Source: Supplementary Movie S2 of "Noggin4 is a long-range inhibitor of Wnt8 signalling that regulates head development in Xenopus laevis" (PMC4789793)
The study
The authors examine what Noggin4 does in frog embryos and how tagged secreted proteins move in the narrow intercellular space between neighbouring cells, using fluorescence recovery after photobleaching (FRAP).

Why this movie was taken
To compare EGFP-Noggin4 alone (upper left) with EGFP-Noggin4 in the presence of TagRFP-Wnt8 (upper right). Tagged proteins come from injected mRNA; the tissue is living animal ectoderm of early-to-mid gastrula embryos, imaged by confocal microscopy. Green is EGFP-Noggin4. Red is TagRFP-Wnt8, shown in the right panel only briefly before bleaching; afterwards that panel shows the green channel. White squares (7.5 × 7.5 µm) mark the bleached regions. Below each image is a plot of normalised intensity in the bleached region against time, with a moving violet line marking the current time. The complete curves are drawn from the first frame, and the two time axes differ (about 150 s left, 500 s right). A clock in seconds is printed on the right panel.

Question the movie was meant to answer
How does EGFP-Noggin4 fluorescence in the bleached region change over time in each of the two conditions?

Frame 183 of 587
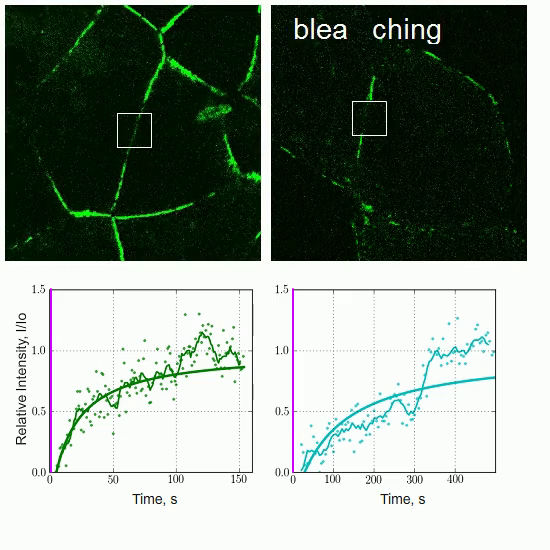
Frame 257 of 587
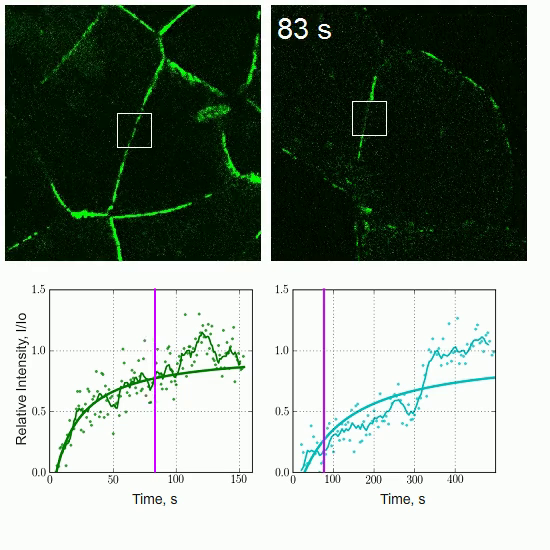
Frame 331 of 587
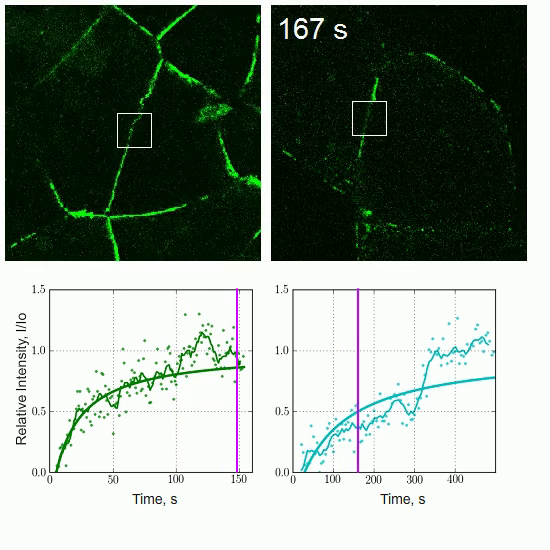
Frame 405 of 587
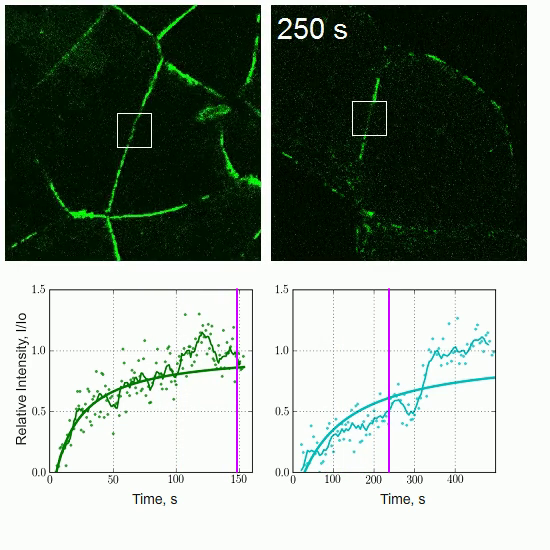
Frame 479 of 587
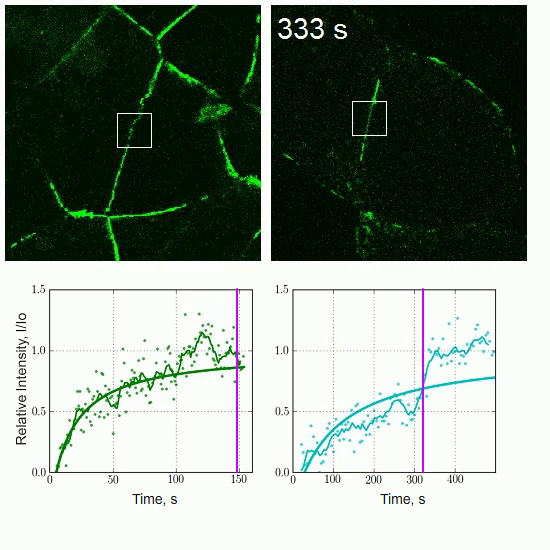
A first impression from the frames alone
Bright-to-dim steps along the border persist while the middle refills, suggesting two Noggin4 pools. Seen: the bright border above the square still ends rather abruptly near its original bleach edge, at about 150 s without Wnt8 and up to 455 s with Wnt8, although faint signal has appeared along the whole dim stretch. No obvious front moves inward from the edges. Established: if one mobile pool refilled the gap by diffusing along the border, the edge should blur and the signal should rise from the ends first. Inference: a small mobile pool spreads quickly along the gap or enters from above and below the focal plane, while a larger held pool barely exchanges. This may apply even without added Wnt8. Tissue drift and a thin, noisy line could hide modest blurring.

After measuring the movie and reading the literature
Bleached Noggin4 border keeps sharp edges
In the one frog-embryo cell border filmed with Wnt8, the bleached stretch of glowing Noggin4 keeps steep ends for over seven minutes while its middle brightens only weakly, as expected if most of the visible protein there is held in place and is replaced slowly.

Does Noggin4 refill a bleached stretch of border by sliding in from the ends, or by slow replacement of a held pool? Sliding should blur the ends; replacement should leave them steep.

What could not be tested comes first. Only one border was filmed with Wnt8, there is no depth, and no bleach-length series or photoconversion. The one other movie does not cleanly repeat the effect: the Noggin2 gap becomes graded late.

In that one border, the upper end stays steep: sigma 0.7 px early and 0.9 px at 360-455 s, about 0.2 um, with the outline masked and drift removed. Inside/outside brightness rises only from 0.16 to 0.29, and the same fit detects blurring when I add it. The line was continuous there before bleaching. The lower end is also steep late, but its early position is largely hidden by the outline. One diffusing pool matching the mid-gap rise would have an edge of about 13 px.

Two things count against a simple two-pool picture. Late signal is higher near both ends than in the middle, about 1.2- to 1.6-fold, where the model gives 1.00-1.07. And the tissue slides and shortens, so some of this may be movement.

Without Wnt8 the claim mostly fails, in one of one border. The abrupt upper end sits on a drop present before bleaching, and the lower end softens from 1.0 to 6.1 px with strong recovery beside it.

So a mostly held pool is supported for one border with Wnt8. That it is held by Wnt8 is inferred. The idea is the paper's own: two-exponential fits and Wnt8 as a near-immobile anchor. The paper shows stills with sharp ends to 50 s but I found no analysis of where along the border recovery happens. The nearest outside result is photoconverted Wnt8, mostly bound and not spreading sideways in the same tissue (PMC8139832).

What is left as new is quantitative and tentative. With the paper's release rate of 0.01 per second, the gap should be almost level with its surroundings by 408 s (0.97); the movie shows 0.29, which my model approaches at about 0.0002-0.001 per second. The published curve can reach 1 because it is scaled to its own end point, and bright border slides into the fixed square (53 to 181, against 55 to 127 in the drift-following middle). The paper averaged many borders; this one may be unusual.

Refill from other depths or EGFP dark-state recovery could supply part of the rise. Raw kymographs over many borders and photoconversion would decide.

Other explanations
1. Refill from above or below the plane, or new secretion, with immobile flanks. For: also fills the gap while keeping steep ends. Against: nothing here tests it; no depth data. It still needs a held flank pool. About 20% as main source of the rise.
2. EGFP dark-state recovery. For: acts everywhere at once; a known FRAP artefact (PMC4169462). Against: the right rise lasts over 400 s, which I judge slow for it (inference). About 10% as main source.
3. Single slowly diffusing pool. For: higher signal near both ends with Wnt8, and softening at the left lower end. Against: edge width on the right. Under 5% as the whole explanation with Wnt8; as a minor addition about 40%; not excluded without Wnt8.
4. Pre-existing bead or gap makes the edge. For: true at the left upper end. Against: right line continuous before bleaching. About 85% left upper end; under 5% right upper end.
5. Drift, tissue shortening or the outline makes the edge. For: the outline made false edges in my first fits, drift inflates the fixed-square rise, the gap shortens by about 3 px. Against: the upper edge survives masking and drift correction. Under 5% for the upper edge; about 15% for the lower.

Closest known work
Nearest: PMC8139832 (Mii et al. 2021; opened by passages). In Xenopus animal-cap cell borders, photoconverted Wnt8 mostly does not spread sideways, its decay fits dissociation, and most Wnt8 and Frzb is bound but exchangeable; Frzb does appear in adjacent areas; 'reaction dominant' is discussed. Same: tissue, border-scale test, bound/free exchange, spatial profiles. Left as new: Noggin4 with Wnt8, refill rather than decay, 455 s rather than 16 s, in one border.
PMC4789793 (source; opened): two-exponential kinetics and Wnt8 retention of Noggin4; no edge test found.
PMC5295678 (opened by passages): adsorption model citing the source's FRAP; no edge test in the passages read.
PMC4169462 (opened by passages): photoswitching artefacts in FRAP.
PMC9569377 and PMC6451077: search openings only, not opened.

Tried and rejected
- First edge fits (sigma 0.3 px) were made by the white outline; redone with masking.
- Automatic lower-end fits rejected; replaced by direct profiles and separate landmark tracking (a known shift of 6,3 was recovered exactly).
- My first simulation started from a partly bleached state and never reached 0.29 (nearest 0.32); my earlier wording that it did was wrong. Redone from a full bleach.
- A uniform gain-plus-offset profile fitted the upper region only slightly better than diffusion when the outline was unmasked (rms 136 against 161), so it is not used as evidence.
- The left upper end as evidence: rejected, pre-existing gap.
- Drift as the cause of the jump near 300-350 s in the plotted curve: not shown; my fixed-square signal rises gradually.
- Noggin2 as a repeat: rejected. My detector began at about 99 s; earlier frames seen by eye only.
- S1/S2 left-cell identity: image match only r = 0.56 with labels present; rests on appearance and the same plotted curve.

